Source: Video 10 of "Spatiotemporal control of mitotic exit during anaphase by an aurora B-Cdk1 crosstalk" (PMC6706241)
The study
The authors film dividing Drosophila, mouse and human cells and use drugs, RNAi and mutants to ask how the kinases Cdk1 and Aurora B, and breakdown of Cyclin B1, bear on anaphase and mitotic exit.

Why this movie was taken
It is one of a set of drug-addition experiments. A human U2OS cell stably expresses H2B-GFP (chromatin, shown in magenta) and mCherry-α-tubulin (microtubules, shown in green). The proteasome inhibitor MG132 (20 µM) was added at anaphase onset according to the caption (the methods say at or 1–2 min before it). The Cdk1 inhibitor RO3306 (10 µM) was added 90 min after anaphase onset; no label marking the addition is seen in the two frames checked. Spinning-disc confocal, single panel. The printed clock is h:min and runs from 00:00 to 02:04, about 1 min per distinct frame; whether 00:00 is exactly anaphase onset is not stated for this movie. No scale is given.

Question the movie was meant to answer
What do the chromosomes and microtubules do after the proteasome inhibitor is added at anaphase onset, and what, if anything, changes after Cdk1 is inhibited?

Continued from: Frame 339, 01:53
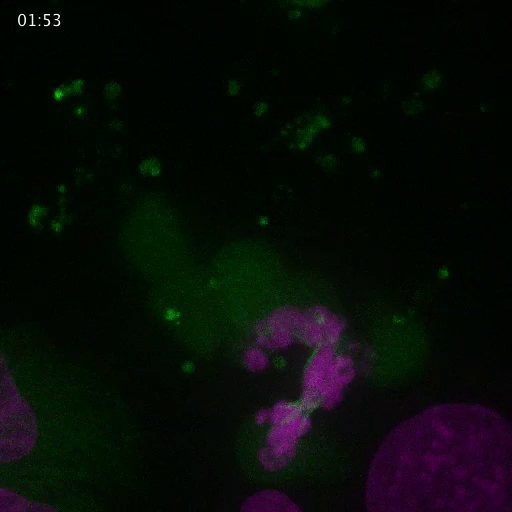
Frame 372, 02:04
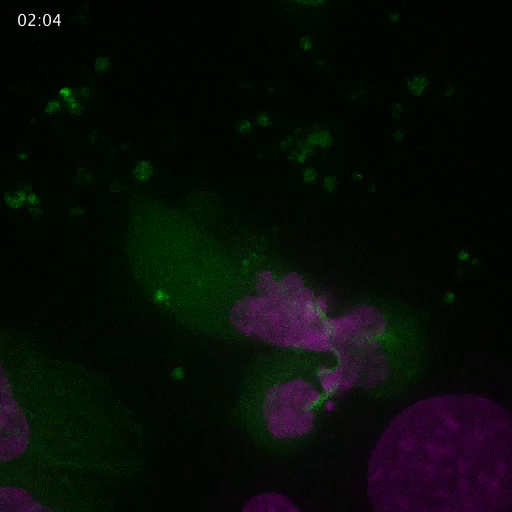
Both daughters are now exiting mitosis, about 30 minutes after RO3306 was due. Below the constriction, the lower daughter's lumpy chromatin rounds up by 01:55, absorbs its side lobe by about 02:00 and becomes a smooth, evenly labelled nucleus-like body. From 01:55 its H2B dims by about a quarter without shrinking, and tubulin becomes scarcer inside it than in the surrounding cytoplasm, as expected if phosphatases reverse condensin and histone phosphorylation and an envelope re-forms, though none is labelled. The upper chromatin broadens and dims into a lobed mass from 02:00.

The cytoplasm ends up in three bodies meeting at one hub: the large upper one, the lower one with the smooth nucleus, and the side body that began as a lobe at 01:48 and now holds dimmer chromatin of its own. Microtubules tighten into a dense, midbody-like bundle at the lower constriction by 01:55, with another along the upper chromatin from about 01:55 and one in the side body by 01:59. This supports late PRC1-type bundling and furrowing that cut across unsegregated chromatin. Blebbing subsides as the upper cytoplasm smooths by 02:00. The sphere I likened to a micronucleus doesn't stay separate.

Thus MG132 allowed sister separation and partial furrowing but held chromatin condensed for some 90 minutes. In the study's MG132-only U2OS cell it stays condensed past nine hours, so exit here is unlikely to be slow escape and implies that residual Cdk1 maintained the state.

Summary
Separase parts sister chromatids once securin is destroyed, while falling Cyclin B1–Cdk1 activity normally lets phosphatases reverse the mitotic state. Here the two came apart. The sisters separated visibly at 00:06–00:07 and cleared the equator by about 00:10 as the spindle also lengthened, so cohesin was very probably cut before MG132 could prevent it. The cytoplasm probably furrowed between the sets from 00:13 to 00:24, compressing a weak microtubule bundle that then vanished, yet H2B showed condensed chromosomes for roughly 90 minutes after separation. Microtubules stayed active: the lower daughter's tubulin focus split into two from 00:23 to 00:31, the upper daughter's main pole swept some 240 degrees around its chromosomes at 01:04–01:12, and both held single chromatids in a loose band by 01:25–01:28.

RO3306 was due around 01:30–01:36 and was probably added near 01:32. The lower daughter's chromosomes drew together from 01:35 and its poles dimmed by 01:38–01:40. The cells deformed from 01:43, and at 01:44–01:50 the lower chromatin stretched along newly parallel microtubule bundles, like a second anaphase. Chromatin was pinched and lobed by 01:53. By 02:04 one mass was smooth and nucleus-like, the others were broad, lobed and dimmer, and microtubule bundles crossed the constrictions. The daughters had exited without properly segregating these chromatids.

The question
The sequence is clear. After MG132, chromosomes separate (00:06–00:12) but do not decondense, and microtubules rebuild spindle-like arrays after a brief, weak midzone (00:24, 00:56, 01:28). After RO3306 is due, chromosomes cluster, cells contract, microtubules bundle and chromatin becomes smooth or lobed (01:35–02:04). The study's MG132-only U2OS cell furrows, then keeps condensed chromosomes past nine hours, and its Aurora B-inhibited cell stays condensed to seven, so slow escape is an unlikely explanation. This supports residual Cdk1 activity holding back exit. It remains indirect: the addition is unmarked, Cyclin B1 and Cdk1 are not reported, and each condition is one cell. Focus shifts at 01:32–01:37 obscure when the response began, and RO3306 specificity is untested here.

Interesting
1. Single chromatids gather in a loose band between two microtubule masses (lower daughter, 01:28–01:36). Separated centrioles may act as poles, with merotelic attachment or chromokinesins positioning chromatids. I am fairly confident of the lower array, less of the upper, which looked one-sided as it swung. Label centrin and CENP-A, image in 3D, and inhibit Eg5 or deplete Kid.

2. The cytoplasm narrows at 00:13–00:24 while chromosomes stay condensed, and the MG132-only cell also furrows. Cortical contraction may tolerate more Cdk1 activity than decondensation does. Confidence is fairly good for furrowing, lower for the threshold idea, as the membrane is unlabelled. Combine membrane and RhoA reporters with a Cdk1 sensor, and vary MG132 timing.

3. By 02:04 three cytoplasmic bodies meet at one hub, and chromatin lies around that hub, reaching into each. Late furrows may cut across unsegregated chromatin, or the first furrow may have regressed and let the sets meet: the gap between the daughters fills in from about 01:40. The arrangement is clear; its cause is uncertain. Test it with membrane, PRC1 and lamin markers in z-stacks, inhibiting Aurora B or ROCK alongside RO3306, then follow DNA damage.

